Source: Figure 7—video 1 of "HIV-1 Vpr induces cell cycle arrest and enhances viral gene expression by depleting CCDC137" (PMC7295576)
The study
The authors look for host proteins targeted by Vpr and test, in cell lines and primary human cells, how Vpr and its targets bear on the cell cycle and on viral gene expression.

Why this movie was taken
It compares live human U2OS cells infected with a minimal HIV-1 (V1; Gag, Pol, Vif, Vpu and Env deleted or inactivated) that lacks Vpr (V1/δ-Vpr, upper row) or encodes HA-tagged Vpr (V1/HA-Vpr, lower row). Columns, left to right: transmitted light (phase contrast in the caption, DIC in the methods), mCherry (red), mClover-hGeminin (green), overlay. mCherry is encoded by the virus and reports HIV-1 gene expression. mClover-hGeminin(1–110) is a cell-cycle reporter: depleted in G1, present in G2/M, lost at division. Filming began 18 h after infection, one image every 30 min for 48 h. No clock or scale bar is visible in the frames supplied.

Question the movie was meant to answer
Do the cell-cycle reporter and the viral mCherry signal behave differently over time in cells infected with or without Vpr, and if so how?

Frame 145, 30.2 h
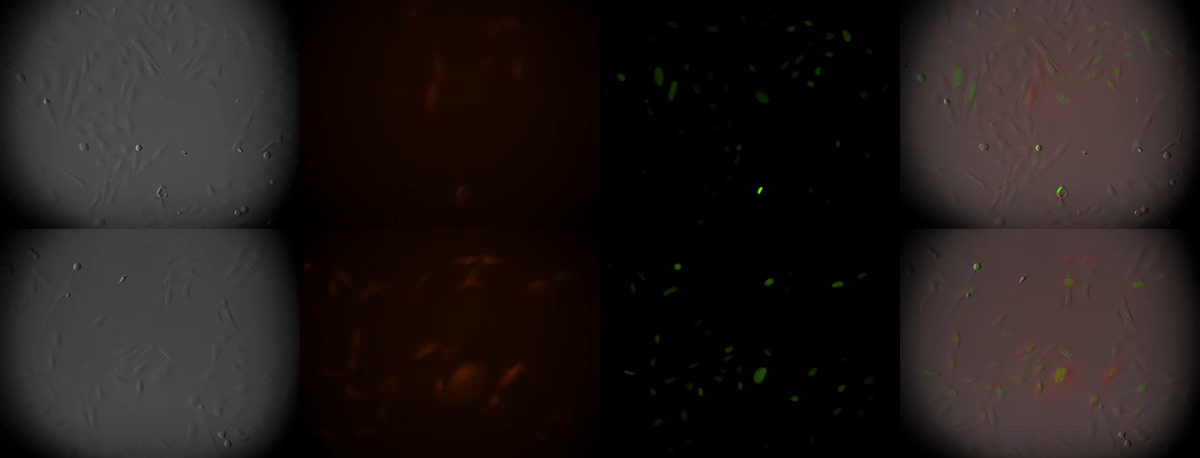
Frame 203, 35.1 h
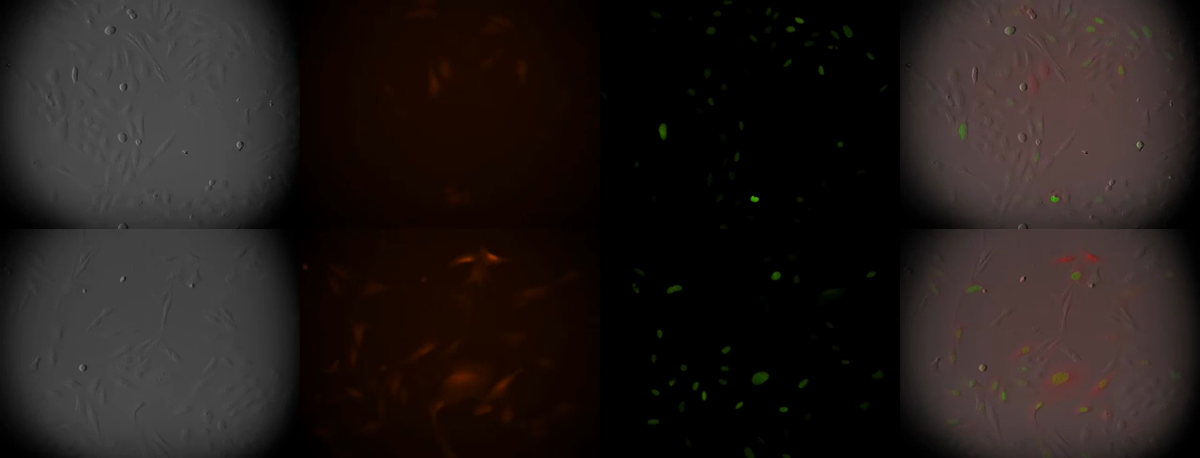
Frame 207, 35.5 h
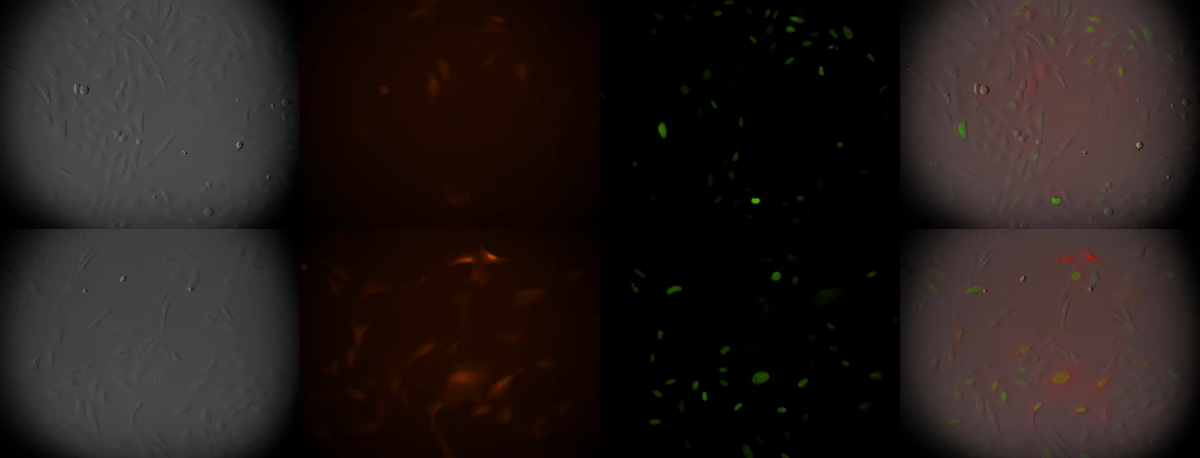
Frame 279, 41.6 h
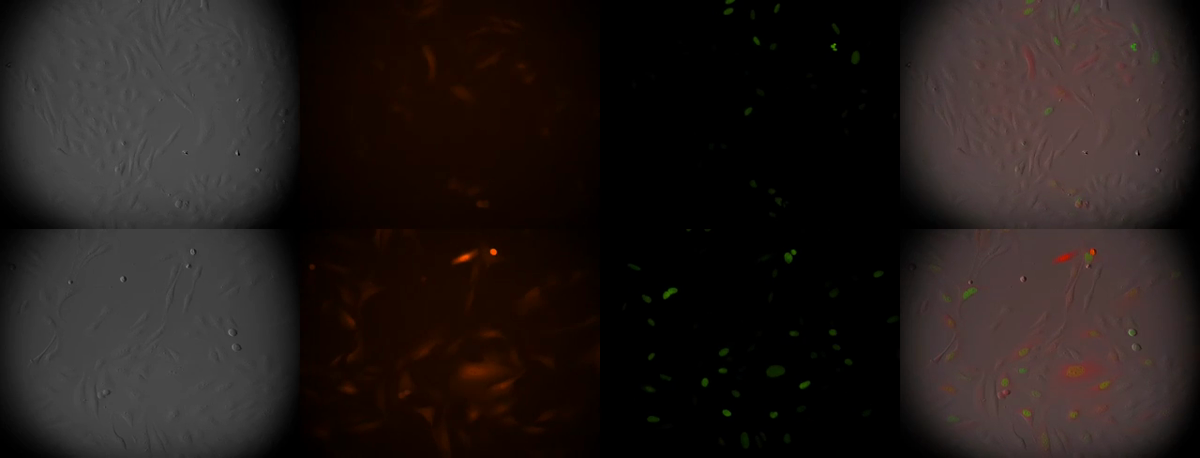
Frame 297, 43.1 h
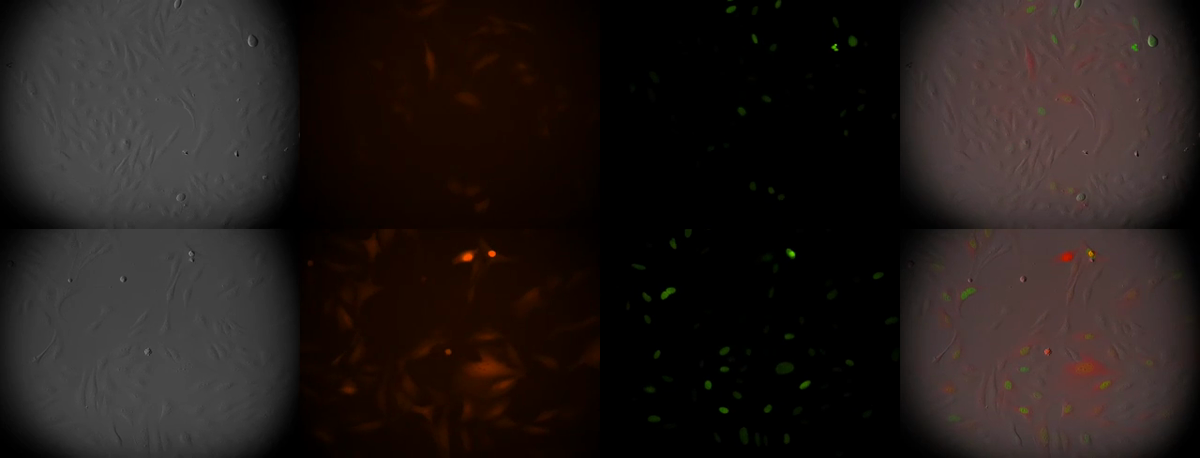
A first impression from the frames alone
Geminin escapes the nucleus into the whole cell and becomes nuclear again within about two hours, with no rounding. Seen: at 35-36.5 h the reporter covers about four times its former area at an initially unchanged total while the cell stays flat. It is nuclear again by 37-37.5 h at about half the total. Established: transient nuclear-envelope herniation and rupture have been reported with Vpr. Inference: the envelope ruptured and resealed, and part of the reporter was then lost, perhaps by cytoplasmic degradation or APC/C activity. The retained total at first argues against a mitotic exit. A focus change or an attempted mitosis without rounding could mimic it.

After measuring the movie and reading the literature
Cell-cycle marker leaks from a nucleus, then returns
In one Vpr-expressing cell that stayed flat, the nuclear cell-cycle marker spread through the cell for about two hours, returned to a single nucleus at reduced strength, faded further and then rebuilt over the next day; whether the nucleus leaked or a cell division failed cannot be told.

The deciding tests, a chromatin or envelope marker and faster imaging, cannot be run on this file, so what follows is one well-documented event with an open cause.

The reporter, mClover-geminin, normally sits in the nucleus until division. In the ordinary mitoses viewed, the cell usually becomes a bright ball for one or two acquisitions and the green signal disappears as daughters appear. One mCherry-positive cell in the Vpr row behaved differently. Between 34.5 and 35.0 h its compact green nucleus was replaced by dim signal across a flat cell. By 35.5 h the area had grown about threefold (93 to 269 px) and the peak had fallen from 70 to 20. From 36 h a nuclear shape strengthened within the haze, and by 38 h a compact nucleus was back. Twenty-seven matched nuclei kept their size and brightness at onset, so this is not focus.

The observation stands with two corrections. The expansion is 2.9-3.4-fold, and the 'unchanged total' is uncertain because a movie-wide brightness step falls at 35.5 h. The story also continues: the total fell further, from 2533 at 38 h to 1267 at 41.5 h, then climbed to 8716 at 66 h. mCherry showed no lasting fall and one nucleus persisted, so division is unlikely.

Seen: the reporter left and regained one nucleus without visible rounding. Inferred: either the envelope ruptured and was repaired, or it broke down in a mitosis that failed without rounding. No rounding, a lingering nuclear shape and slow refilling favour rupture. Against it, the fall continued for about four hours after refilling, and two control-row cells showed spread reporter while flat just before dividing. A giant neighbouring nucleus dimmed and recovered without a spill, so the late fall is weak evidence for mitotic exit too. I put rupture and failed mitosis at even odds, about 45% each.

A search tuned to recover this cell found 1 refilling event in the Vpr row, 0 in the control row and 0 in two CCDC137-knockdown movies, one of them crowded. One against zero cannot be credited to Vpr.

The source paper's searched text, Methods, reporting form and viewed figures (7, 5, 4 supplement 3) do not report it. The nearest paper opened, PMC3899331, already describes Vpr cells leaving G2 without division after long rounding, using the same kind of reporter. Vpr-induced envelope rupture is an older claim, known here from background and a citation. What is new is at most one flat, reversible spill of uncertain cause.

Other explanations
1. Envelope breakdown in an attempted mitosis without visible rounding, then exit without division (slippage/endoreplication), about 45%. For: 2 control-row cells (32.0 h and 38.5 h) show reporter spread while still flat, with daughters one acquisition later; the later fall to about a third and rebuild to over twice the start fits partial APC/C activity and another cycle; Vpr-driven failed mitosis is published (PMC3899331). Against: no rounding in about 2 h; one compact nucleus without visible micronuclei (resolution is poor, about 13 px per nucleus); reporter never fully cleared. A giant neighbouring nucleus dims (4626 to 2199, 44-46 h) and recovers without spill, so the late dip need not mean mitotic exit.
2. Ordinary division with a daughter overlooked, about 4%. Faint nuclei near the target after 38 h: one sits at a cell body seen in DIC before the event; the origin of the other (about x 252, y 45) was not traced. mCherry shows no lasting halving.
3. Focus, codec or splice artefact, under 2%: neighbours sharp. The codec does distort totals at 35.0-35.5 h, and mCherry at 35.0 h looks copied from 34.5 h.
4. Import block, cell fusion or transient toxicity without rupture, about 4%: untested.

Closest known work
Nearest opened: PMC3899331, time-lapse of Vpr-expressing HeLa/Fucci2 with mVenus-hGeminin(1/110). Same: Vpr, same reporter type, G2 arrest, exit without division in about 8-11% of cells, ascribed to envelope breakdown and failed mitosis. Differs: after long rounding, with micronuclei and a yellow-to-red switch. Left as new: one flat, reversible spill with partial loss and later rebuild; passages read do not report it.
de Noronha 2001 Science: not opened, title seen as reference 11 of PMC3899331; from background knowledge, Vpr-induced envelope herniation and rupture with nuclear-cytoplasmic mixing, the same kind of event as the rupture reading. Resealing and cell-cycle details not compared.
PMC8657813 (abstract only): transient interphase ruptures and ESCRT repair; no Vpr in the abstract.
PMC13025569 (opened at keyword passages): review of ATR in envelope rupture; nothing on Vpr or HIV in the passages returned.
PMC2211753 (abstract only): Vpr at the nuclear envelope.

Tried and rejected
Focus loss: rejected by 27 matched nuclei. Splice or frame duplication: acquisitions evenly spaced; a global brightness step at 35.5 h only in this interval. Hidden division: disfavoured by one nucleus and no lasting mCherry fall, not excluded. A first red measure followed the green mask and seemed to fall about 40%; a fixed window removed this. The first automatic search missed the known case and was loosened until it found it, so it is tuned on the target and may miss weaker events. Its 3 hits per main row: control row, 2 flat spreads then division and 1 neighbour mismatch; Vpr row, the target, 1 neighbour mismatch and 1 rounded, blebbing cell that lysed or died. Other movies: 14 and 3 hits in the knockdown rows, 0 in control rows; on small galleries these look like divisions, moving rounded cells or neighbour mismatches, not traced one by one.

